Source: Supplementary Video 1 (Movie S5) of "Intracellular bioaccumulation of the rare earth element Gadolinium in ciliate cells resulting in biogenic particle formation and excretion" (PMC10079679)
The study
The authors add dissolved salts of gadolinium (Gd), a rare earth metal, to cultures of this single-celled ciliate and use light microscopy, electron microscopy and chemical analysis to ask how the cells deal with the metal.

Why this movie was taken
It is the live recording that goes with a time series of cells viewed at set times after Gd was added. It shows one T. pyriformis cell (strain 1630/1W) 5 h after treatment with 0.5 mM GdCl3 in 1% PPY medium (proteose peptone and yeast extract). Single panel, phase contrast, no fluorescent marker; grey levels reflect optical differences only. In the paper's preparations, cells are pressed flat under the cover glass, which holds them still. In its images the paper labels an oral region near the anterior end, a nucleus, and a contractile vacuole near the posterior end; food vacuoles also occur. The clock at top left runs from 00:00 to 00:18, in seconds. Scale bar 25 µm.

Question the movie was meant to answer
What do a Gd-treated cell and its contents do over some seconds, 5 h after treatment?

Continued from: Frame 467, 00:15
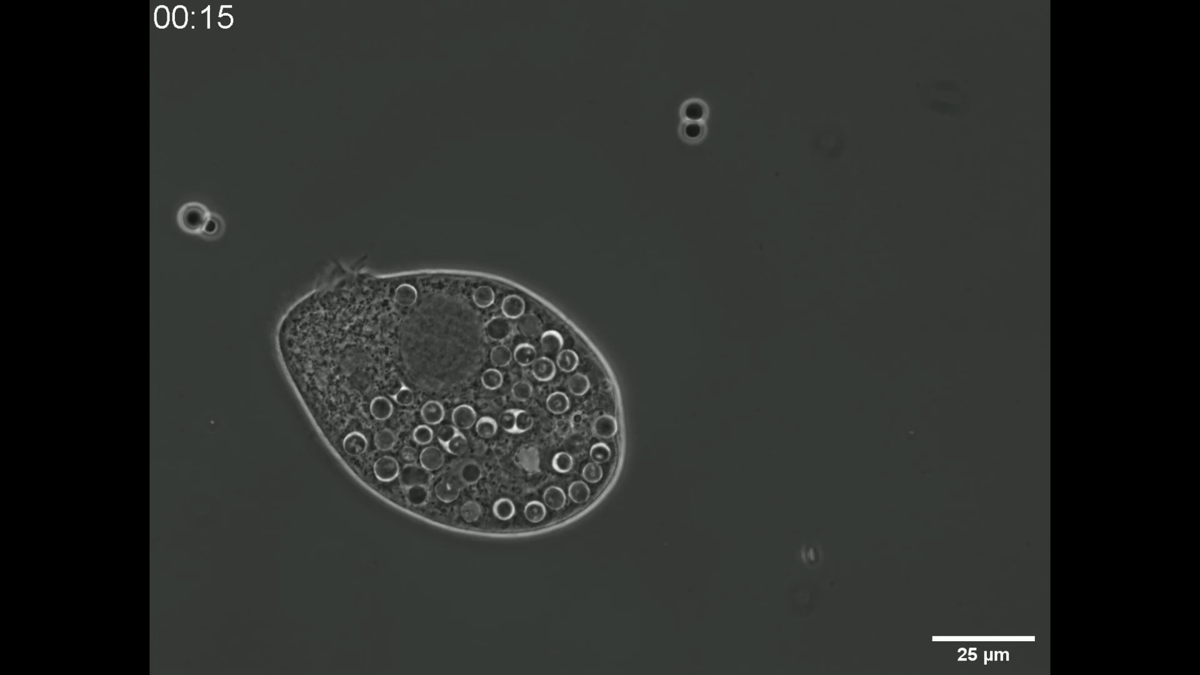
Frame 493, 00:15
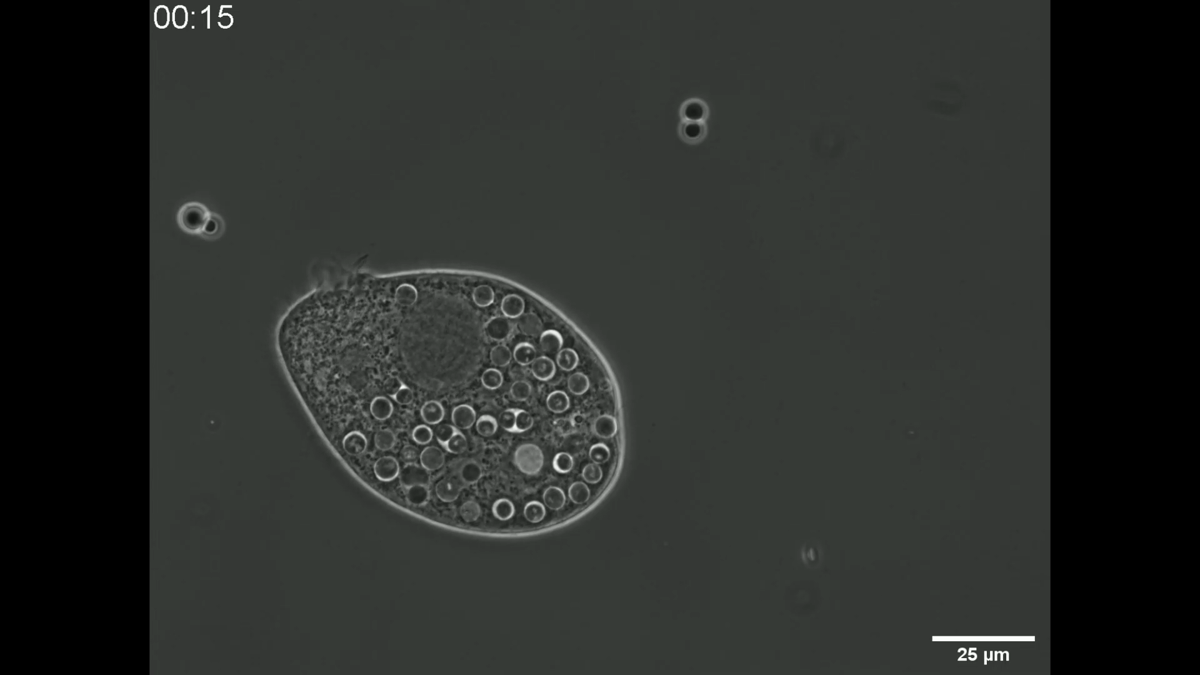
The contractile vacuole finishes its refill and again becomes one smooth, round bladder, a little under 8 µm across. The tapered patch first fills out into a broader, slightly elongated compartment with a few blunt corners, then those corners disappear over less than a second. Its outline gains area as well as roundness, so this is probably continued inflow from the ampullae together with tension smoothing the joined membrane, although a change in depth could also widen it.

Rebuilding the bladder this quickly also needs membrane. In *Paramecium*, bladder membrane folds into fine tubules at discharge and is reused at filling; similar recycling could occur here, but such tubules would be too fine to see. No ring of swollen ampullae has appeared yet, which fits their fluid having drained into the bladder.

Among the oral cilia, the tuft is now blurred and arched while the dark pointed bundle beside it is at the same place again, so that bundle may be beating less than its neighbours or being caught at a similar phase. The posterior margin draws slightly farther in against the docked food vacuole, which keeps its dense contents.

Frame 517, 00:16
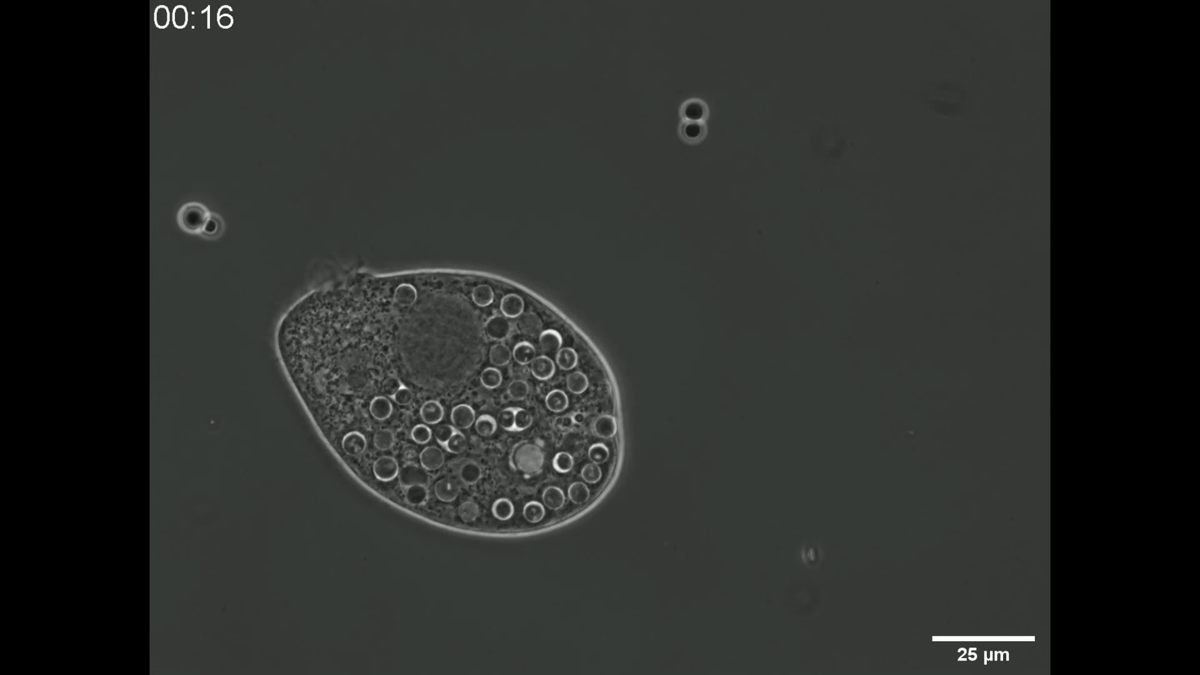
The contractile vacuole is preparing for another discharge: its ampullae are refilling around a bladder that is still full. The bladder stays smooth and round for roughly the first quarter-second. Small bright lobes then appear at parts of its rim and enlarge over about half a second, until a long crescent wraps the side facing the anterior, a rounded lobe sits toward the posterior, and smaller ones lie between. A dark line separates the crescent from the bladder, and the bladder does not widen as the lobes swell, so newly collected fluid is probably being held in the ampullae. That supports the idea that they seal off from the bladder before the pore opens, although the connections themselves are not resolved and the bladder could still be gaining depth. It has not yet emptied.

At the oral region, the dark pointed bundle loses its sharp outline and blends into the blurred tuft. This weakens my suggestion that it beats less than its neighbours; it was probably often caught in a similar posture.

The posterior margin keeps drawing in, by about 0.2 µm, over the docked food vacuole. All the food vacuoles keep their dense contents.

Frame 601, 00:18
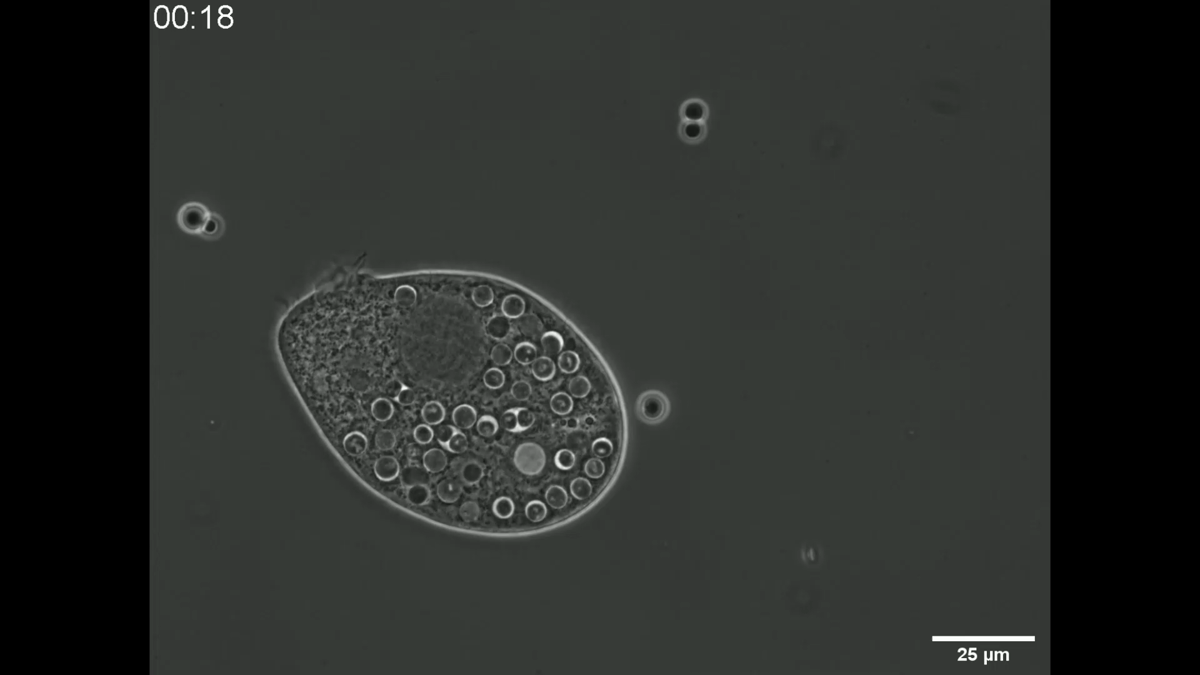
The cell egests one of its dense spheres. The vacuole already docked at the posterior margin bulges against it as the margin draws in by a further 0.7 µm. The sphere then straddles the cell edge and pops free in about 0.2 s, leaving no vacuole. This fits exocytosis at the cytoproct, where in *Tetrahymena* spent phagosomes dock, fuse and release their residue, followed by membrane retrieval (PMC2954822).

The flattened margin springs back outward by nearly 2 µm within about 0.7 s and becomes smooth. The docked vacuole had therefore probably been held against a cortex under tension or tethered to it; pressure from flattening may also help push the sphere out.

The sphere jumps about 10 µm, then drifts only a few more, and stays intact, so its contents are cohesive. Its resemblance to the free spheres strengthens the idea that those were egested too. My statement that the dense material stays inside held only for the earlier seconds: the cell can discard it, one package at a time. Phase contrast cannot show whether it contains Gd.

The contractile vacuole discharged a seventh time about 1.2 s before this and has rounded up again, so water expulsion and egestion proceed at separate sites, the former far more often here.

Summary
This *Tetrahymena* runs two separate export routes. In the contractile vacuole, the ampullae swell around a full bladder, which then collapses in about 0.1–0.2 s. The lobes start to merge about half a second later and round up about 1.4 s after the collapse. The cell completes seven discharges from 00:00 to 00:17, at intervals of 2.5–3.0 s (mean 2.7 s), and has a round bladder, about 8 µm wide, again at 00:18. Expulsion and membrane fusion therefore remain functional, with ampullae probably sealed off during discharge.

The other route is slower. About forty probable food vacuoles hold condensed spheres. One steps about 1.4 µm toward the posterior margin at 00:01 but stops short of it. From then on the vacuole hardly moves; the cell margin comes to it, drawing in by almost 3 µm up to 00:18, partly in a step at 00:06–00:07 and most strongly at the vacuole. At the start of 00:18 the sphere leaves intact in about 0.2 s and the margin springs back, consistent with exocytosis at the cytoproct. The other vacuoles move at most about 2 µm, and no new food vacuole is seen forming, although the oral cilia move throughout.

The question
Five hours after Gd addition, this cell is intact, moves its oral cilia, repeatedly expels water and ejects one dense sphere. The movie answers the question clearly as a description of these actions. Frames at 00:00 and 00:01 show the bladder filled and collapsed, 00:08 the ampullae swelling, and 00:15 and 00:18 the sphere inside and then outside.

It answers only partly how the cell deals with Gd. The authors' caption calls the spheres Gd-containing particles and places the release at the cytopyge, but phase contrast cannot show the metal. The pre-existing free spheres have no recorded origin, and there is no untreated cell. One egestion gives no rate.

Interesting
1. Discharge every 2.5–3.0 s implies a large water flow for this cell. Dilute medium, compression or Gd could all raise it; in *Colpoda*, pulsation frequency follows external sucrose concentration (PMC4070682). The rhythm is clear, its cause unknown. Compare treated and untreated cells, with and without compression, across osmolarities.

2. The cell twitches about 0.4 s after the first, third and fourth discharges, by up to about 1 µm, but not after the second, fifth or sixth. Free spheres outside stay still, so the cell itself moves. The first twitch coincides with the vacuole's step toward the margin, and the later two with inward steps of the margin. Discharge, or the start of refilling, might trigger a small contraction that helps docking. Confidence is low: three twitches, one egestion, and compression may contribute. The margin's recoil after release is clear and suggests stored tension. Correlate outline, discharge and egestion in many uncompressed cells.

3. The expelled sphere keeps its shape, and some vacuoles hold two. Vacuole fusion may bring spheres together, and pairs outside could be released together or stick later. Cohesion is fairly certain, pairing history is not. Track labelled vacuoles and analyse collected spheres for Gd and phosphate by electron microscopy with X-ray analysis.

